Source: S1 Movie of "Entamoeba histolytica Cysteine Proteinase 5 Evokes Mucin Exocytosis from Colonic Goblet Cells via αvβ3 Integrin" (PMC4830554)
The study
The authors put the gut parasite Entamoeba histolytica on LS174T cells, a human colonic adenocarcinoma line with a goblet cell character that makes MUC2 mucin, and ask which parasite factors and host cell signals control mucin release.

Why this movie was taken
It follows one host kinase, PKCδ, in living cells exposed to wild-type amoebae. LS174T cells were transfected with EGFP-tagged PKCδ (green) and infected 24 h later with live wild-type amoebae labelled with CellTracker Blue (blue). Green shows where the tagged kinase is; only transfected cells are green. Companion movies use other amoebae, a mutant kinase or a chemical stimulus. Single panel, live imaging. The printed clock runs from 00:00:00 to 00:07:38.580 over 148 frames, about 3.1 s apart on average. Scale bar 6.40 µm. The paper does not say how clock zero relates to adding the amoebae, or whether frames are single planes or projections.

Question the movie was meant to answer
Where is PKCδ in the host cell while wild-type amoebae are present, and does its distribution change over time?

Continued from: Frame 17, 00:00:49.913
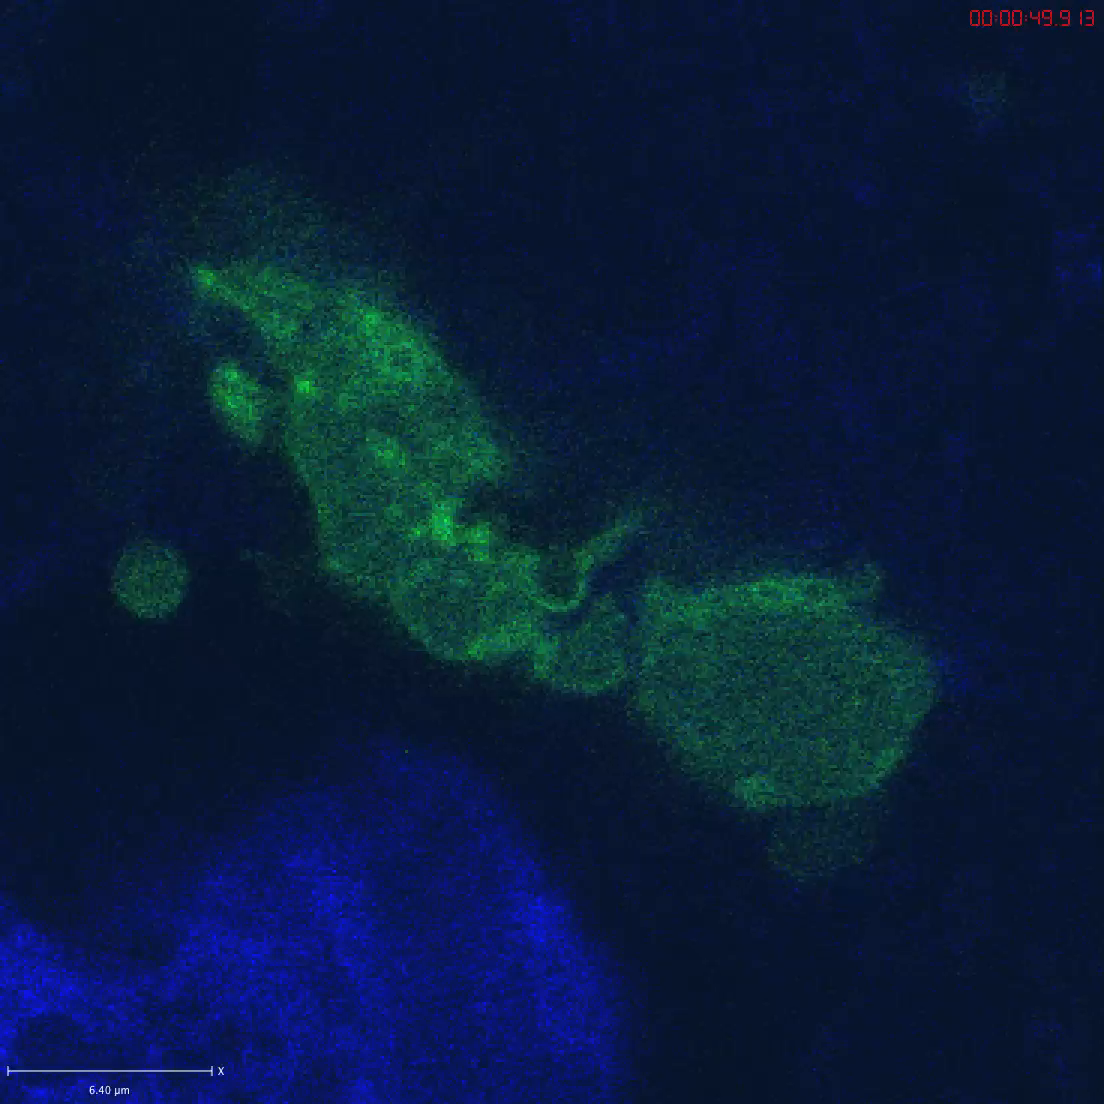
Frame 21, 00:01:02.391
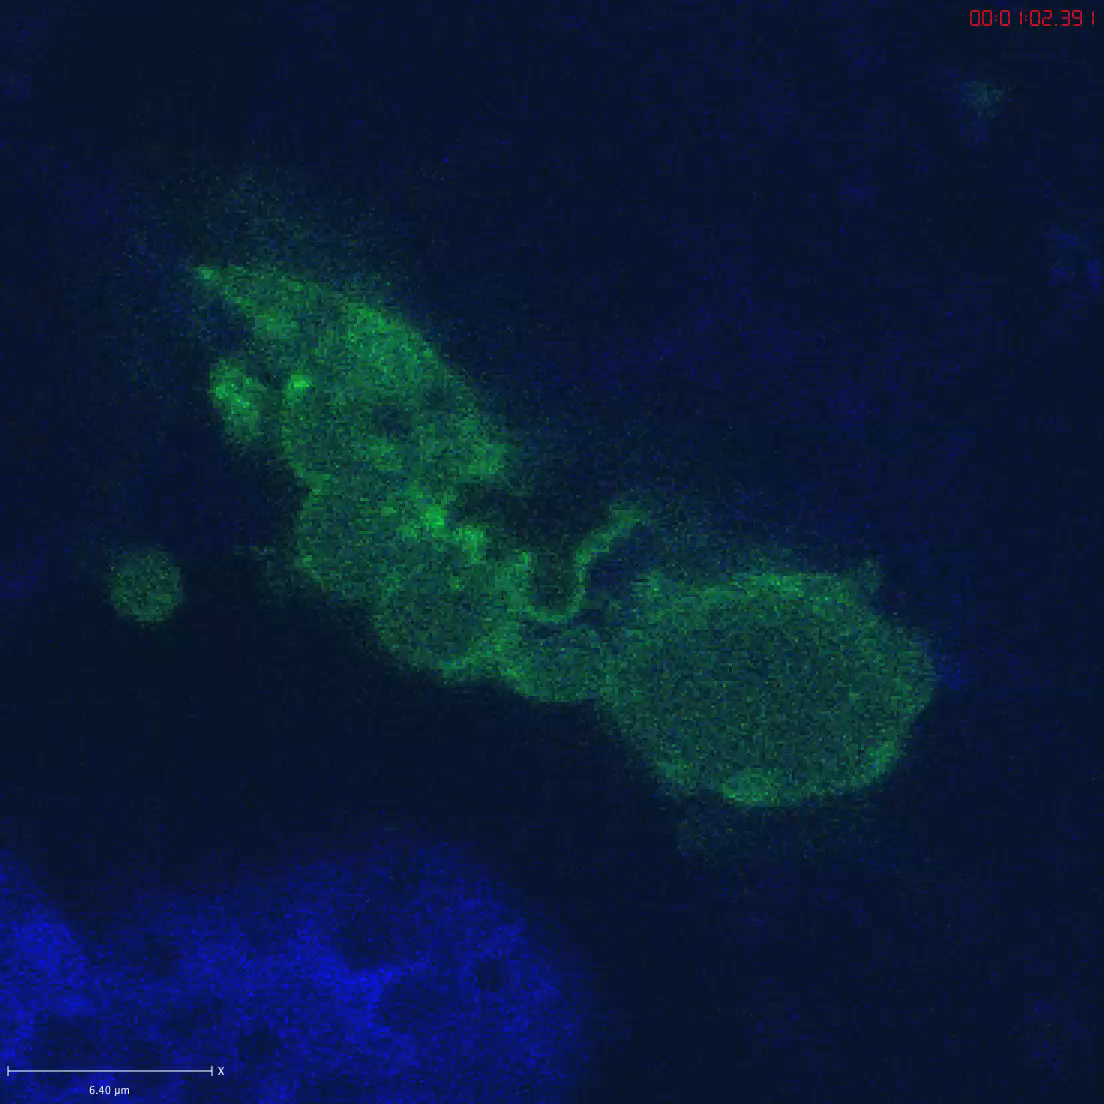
The amoeba continues to retract, about 3 µm over these 12 seconds, so it now sits roughly 5 µm from the host's middle lobe. Vacuole-bearing endoplasm moves into the former smooth lobe, and several dark vacuoles become clear there, while a neighbouring mass of endoplasm advances by over 1 µm. Cytoplasm is therefore probably being rerouted within the amoeba as its cortex contracts, though a focal shift could reveal some vacuoles.

The host is still changing shape without contact: its middle lobe bulges almost another micrometre on the amoeba-facing side, so my earlier view that the rebound was finished looks wrong. Slow elastic recovery or internal pressure could drive this. The cleft beside the rounded end closes against the lower lobe, suggesting these pieces are connected or pressed together.

PKCδ sharpens the U-shaped strand, probably a membrane fold or thin process, but remains diffuse elsewhere. About 56 seconds after first apparent contact, it has made no general move to the plasma membrane.

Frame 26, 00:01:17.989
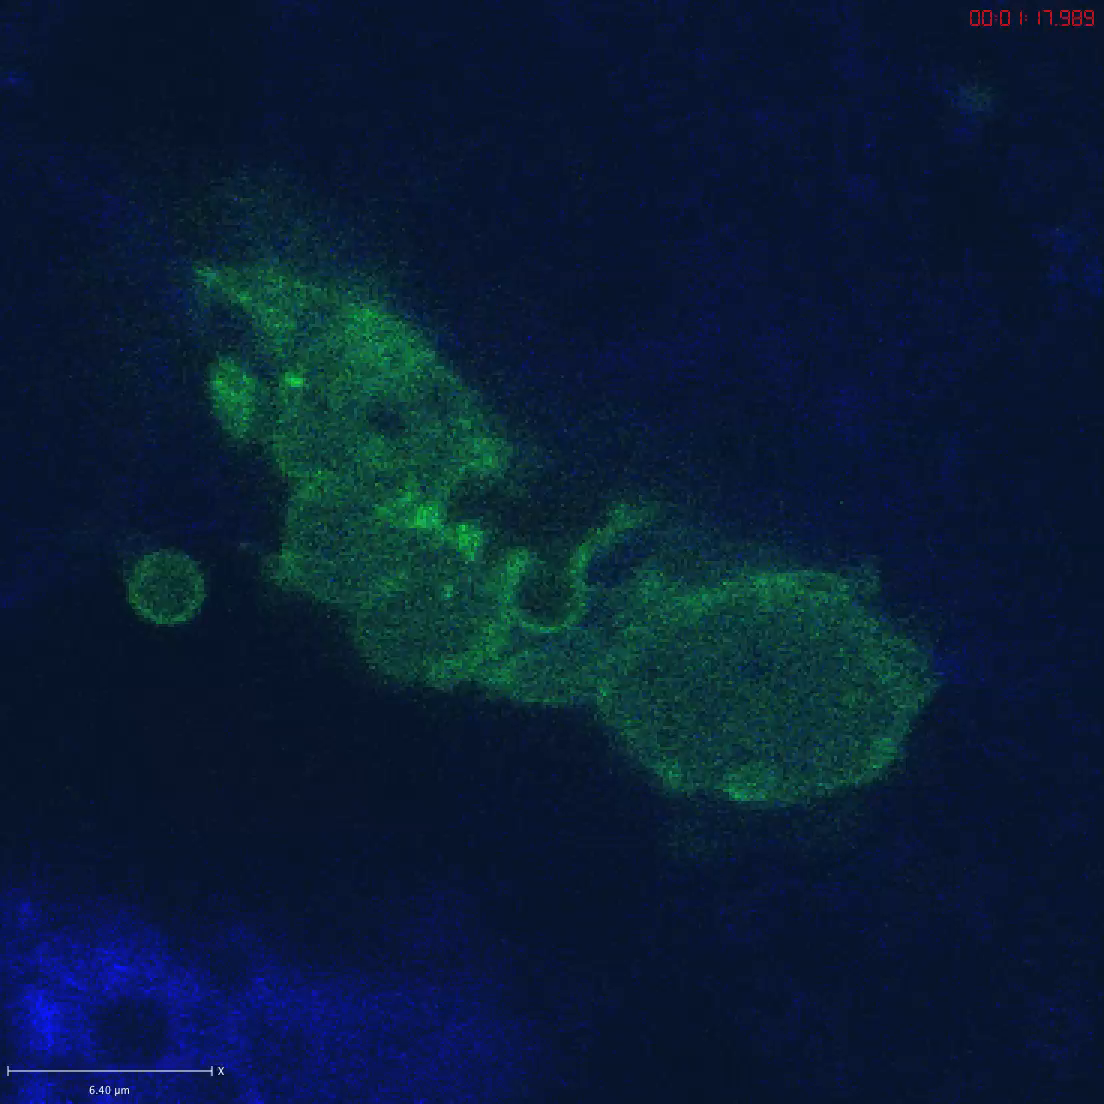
PKCδ now shows its first clear rim, but on the isolated sphere beside the host rather than on the main cell group. The sphere changes from an evenly filled disc to a ring with a dimmer interior, mainly between about 1:09 and 1:12, as it drifts roughly 0.6 µm toward the host. If it is a shed bleb, diacylglycerol in its membrane could be capturing the kinase. However, it also looks slightly wider, so the focal plane may simply have reached its equator and exposed kinase already at the membrane.

In the host, the U-shaped strand rounds into a cup about 2 µm across, probably a folded or invaginated surface, and the cleft beneath it closes. The middle lobe bulges another 0.5 to 0.9 µm toward the amoeba. Most kinase remains diffuse, with no continuous rim.

The amoeba retreats another 2 to 4 µm and its former front dims, consistent with both withdrawal and lifting out of focus. Continued host remodelling therefore needs no visible contact here.

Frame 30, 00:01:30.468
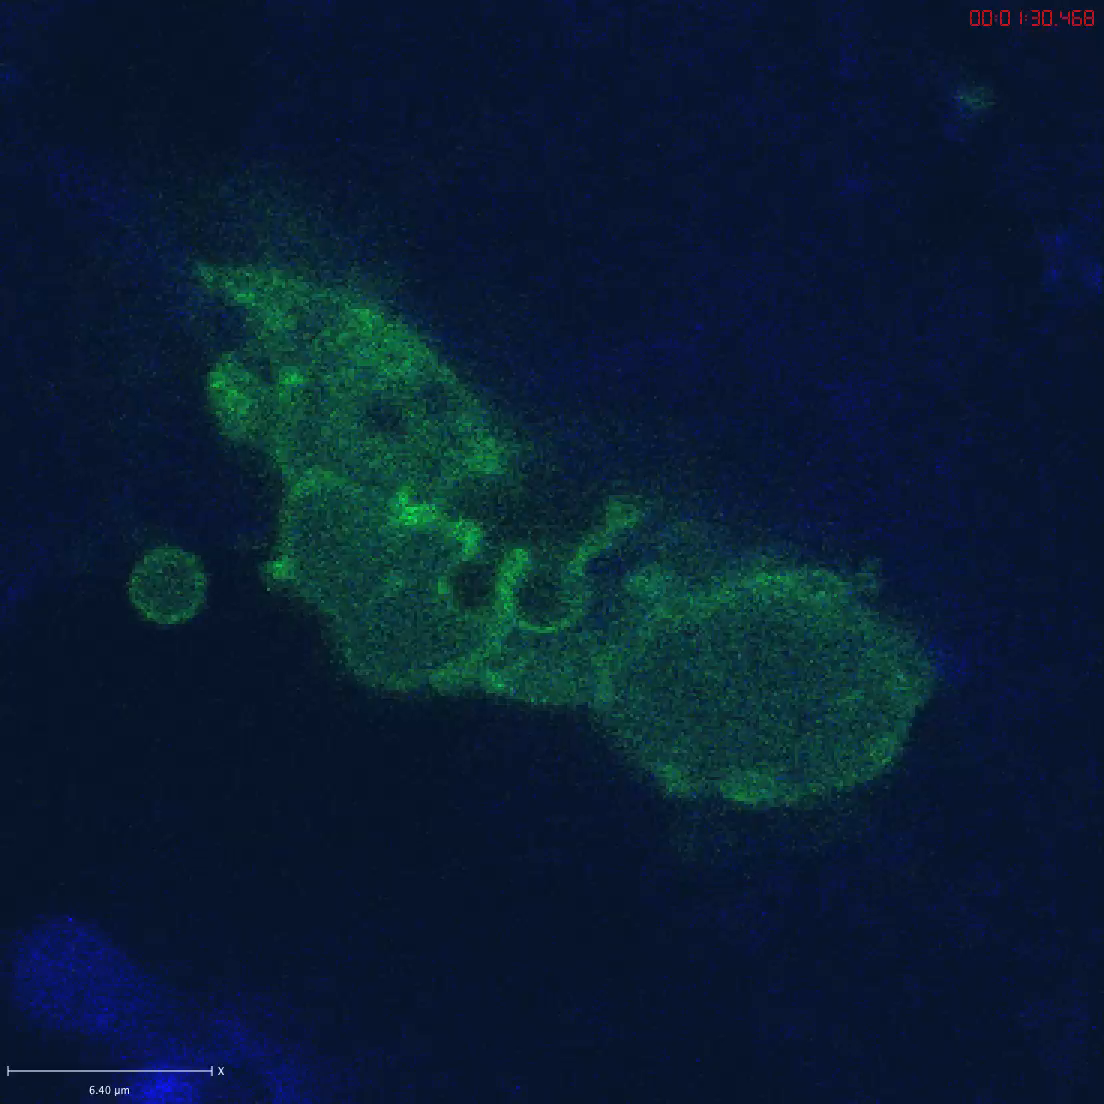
The host cell is now opening a compartment beside the cup-shaped fold: a dark hole about 1.5 µm across appears in the middle lobe, mostly between 1:24 and 1:30, and PKCδ lies brightly along its wall shared with the cup. It may be another surface pocket, a vacuole or a swelling mucin granule. Movement into focus is also possible, and without a MUC2 marker this is no evidence of secretion.

The middle lobe bulges about another 0.8 µm toward the retreating amoeba and its interior looks smoother and dimmer. This suggests swelling or bleb-like expansion, though a focal shift could contribute. PKCδ brightens at one edge point but forms no continuous rim there. The isolated sphere keeps its ring without further widening, so its membrane association looks stable, whether new or pre-existing.

The amoeba withdraws to roughly 10 µm from the host. Its vacuole-bearing endoplasm leaves view, leaving a smooth, rounded, evenly labelled lobe, probably organelle-poor cytoplasm.

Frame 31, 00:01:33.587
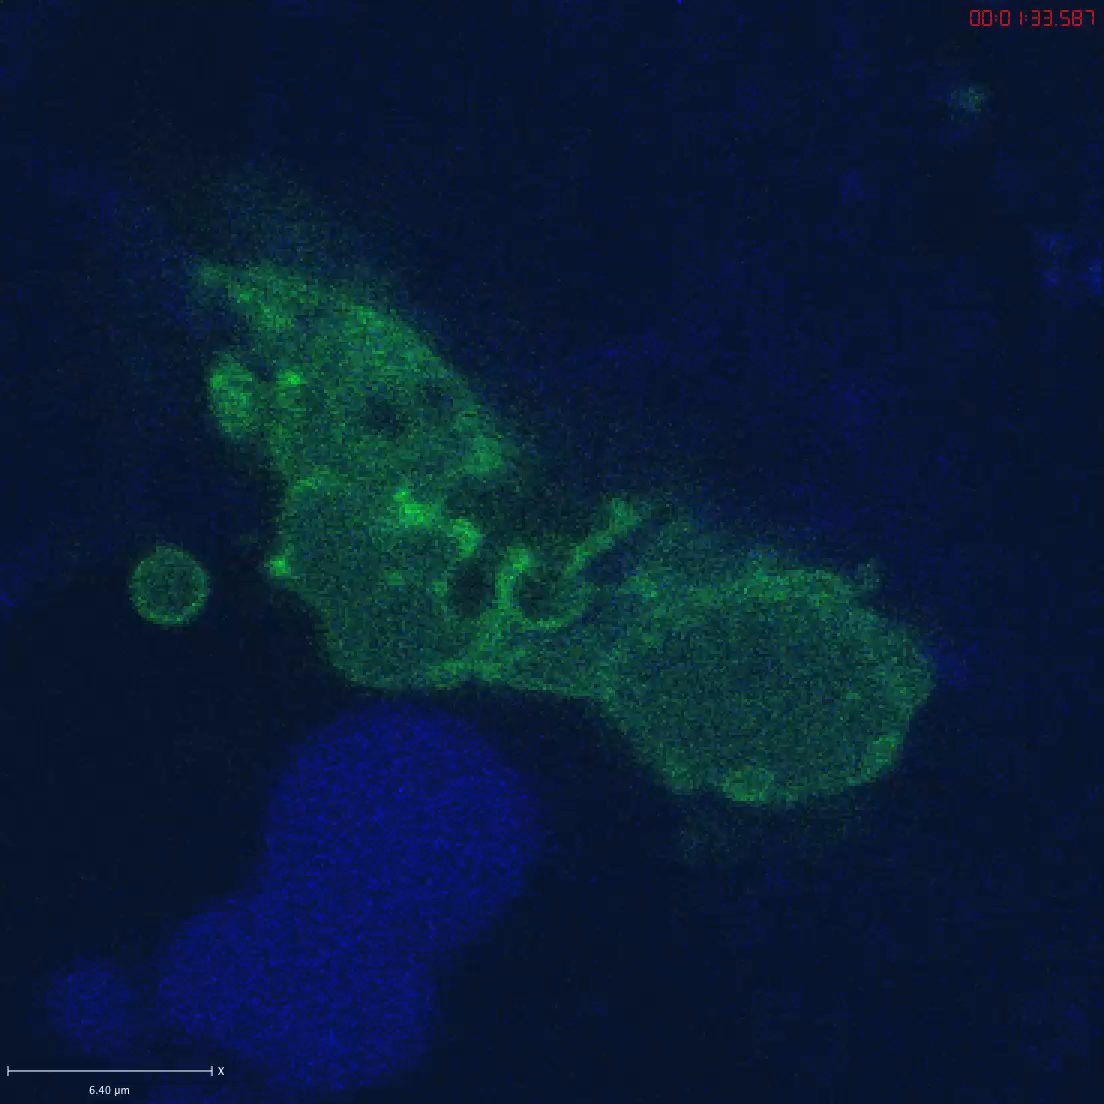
The amoeba strikes again. Within one 3-second interval it throws a smooth lobe about 8 µm wide and 10 µm forward, to within roughly half a micrometre of the host's middle lobe. The even CellTracker label, absence of vacuoles and waist between two rounded bulges suggest one pressure-driven bleb budding from another. The rounded lobe seen earlier shrinks and dims alongside, so cytosol may be draining from it into the new front, though some of this volume may have entered from out of focus. The long retreat was therefore not a departure from the host.

This time the host is barely deformed: its facing edge keeps its position and curve, and a thin gap remains, so firm contact is not established.

PKCδ stays diffuse along that edge. The dark compartment lengthens slightly and the neighbouring cup looks more open, which favours shifting folds over a sealed vacuole. The bright edge point and ringed sphere persist, with no general recruitment to the plasma membrane.

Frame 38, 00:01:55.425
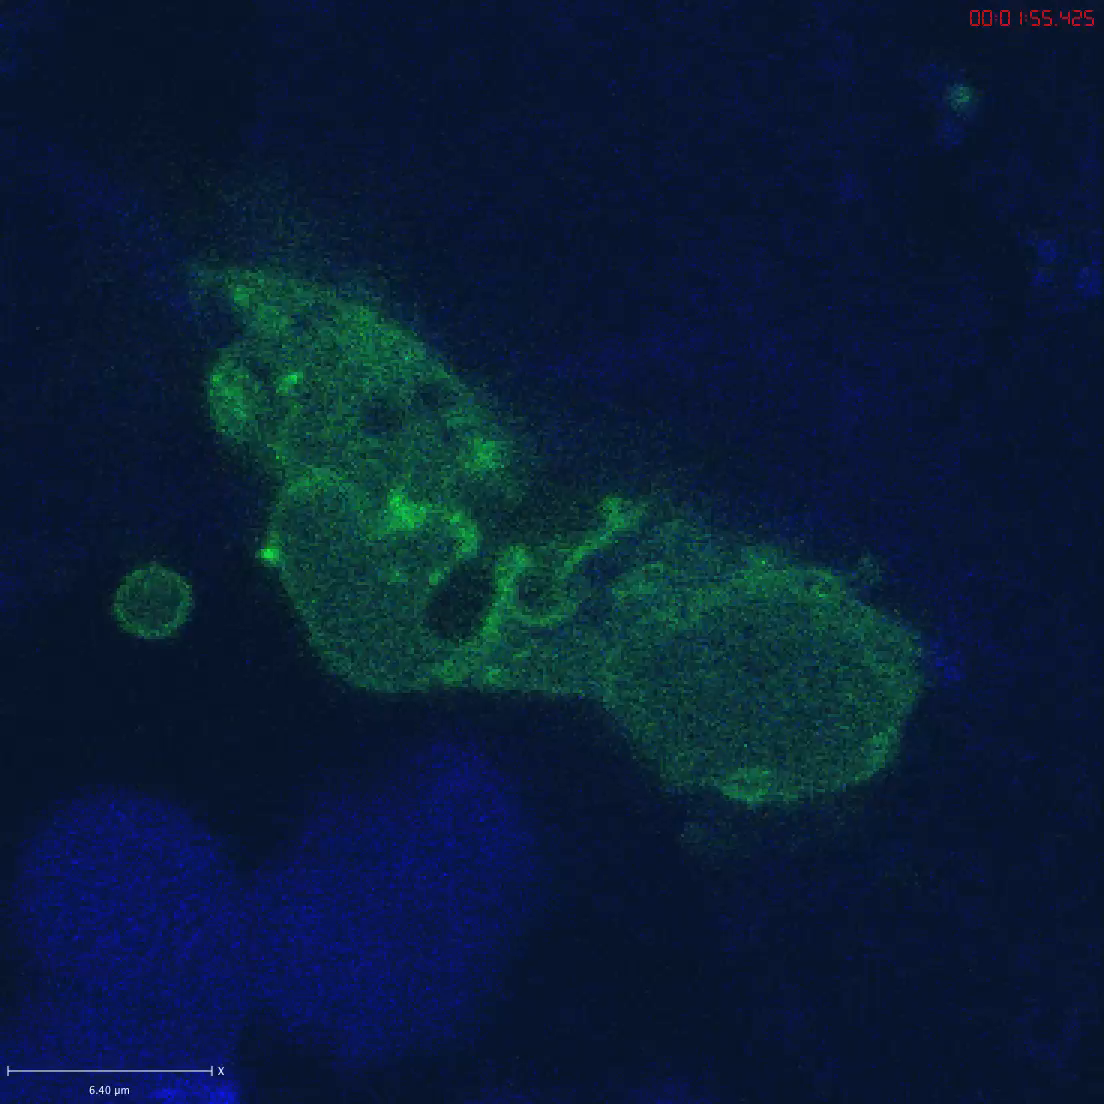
The amoeba presses its lobe against the host only briefly, then redirects. Within three seconds the lobe advances another 0.7 µm or so and appears to meet the middle lobe, while its waist fills with cytosol. By 1:46 it is receding, and by 1:49 a second smooth lobe, nearly 7 µm wide, has pushed forward about 5 µm beside it. The first then tapers and fades, so pressure has probably shifted to the new bleb, though some may have left focus.

The host flattens by at most half a micrometre and recovers. Its dark compartment enlarges to roughly 2 by 3 µm, through swelling or a pocket opening further into view. The flank below the bright edge point fills out by about 0.7 µm, and the apparently detached piece now looks joined to the upper lobe, supporting continuity out of plane.

PKCδ shows the first hint of a rim on the middle lobe: its edge facing the amoeba is about 20% brighter than the cytoplasm just inside, up from about 10%. The edge itself gains little, because the lobe's cytoplasm has also dimmed, so weak recruitment is possible but unproven. The enrichment outlasts the touch. The drifting sphere's ring weakens around 1:40 and returns, so its first appearance more likely reflected focus than new recruitment.

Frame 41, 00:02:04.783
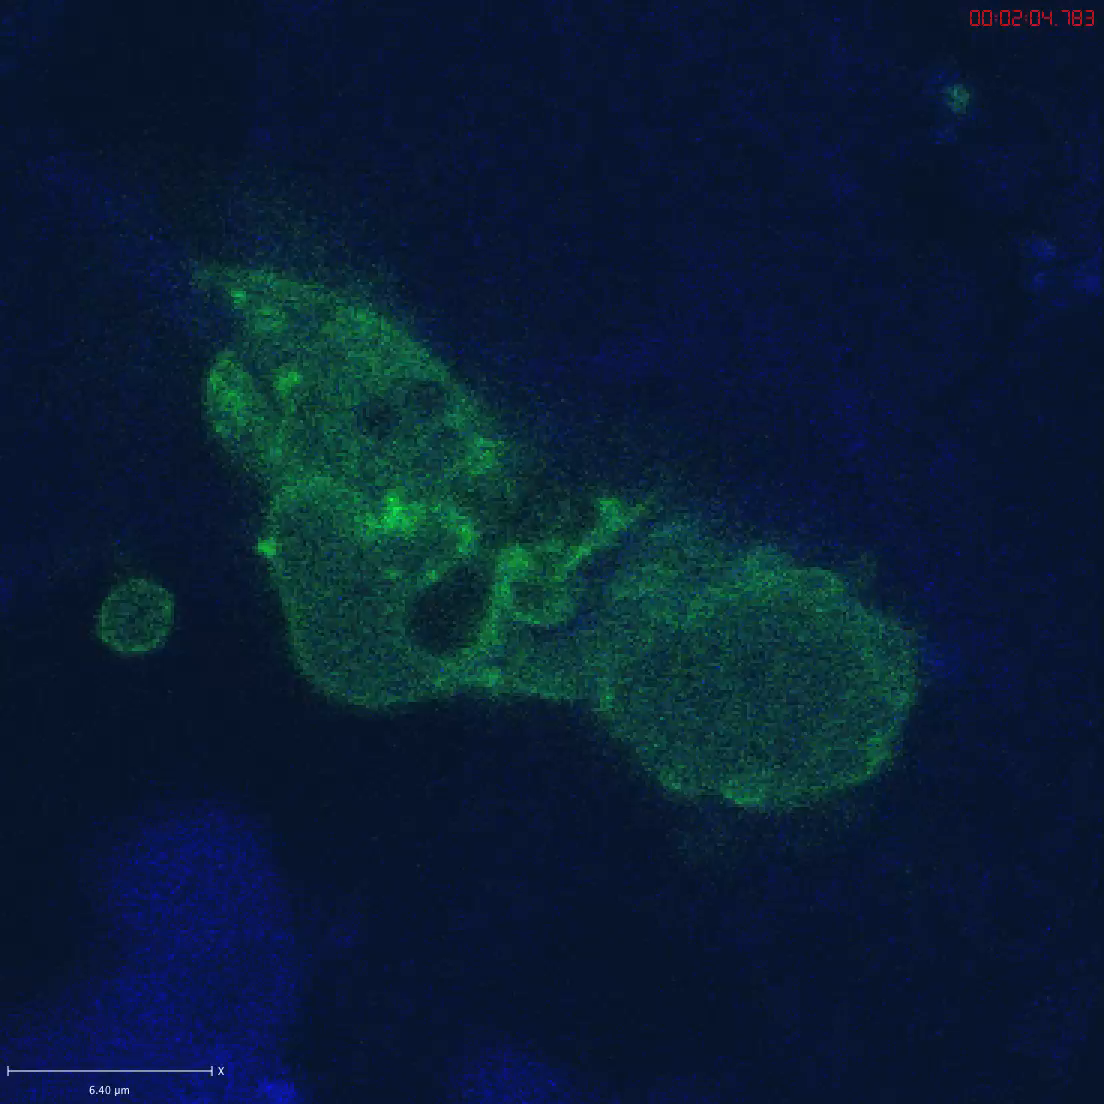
The amoeba's second strike ends without renewed contact, as both smooth lobes leave the host's side. The lobe that touched the middle lobe fades over about 9 seconds while its faint tip stays almost in place. That favours thinning or lifting out of the focal plane over a simple pull backward, although cytosol draining into the rest of the amoeba could contribute. The newer lobe narrows from nearly 7 to about 5 µm and recedes by under 1 µm, so it did not keep growing at its neighbour's expense.

The host keeps expanding without a push: its middle lobe gains about 0.4 µm toward the amoeba, and its dark compartment widens to roughly 2.5 by 3 µm. The cup beside it looks more closed, consistent with a mobile membrane fold.

PKCδ still outlines these folds and stays diffuse elsewhere. The lower lobe shows brighter edge stretches around its dim interior, but thin cytoplasm around a nucleus could look the same, so membrane recruitment is not established.

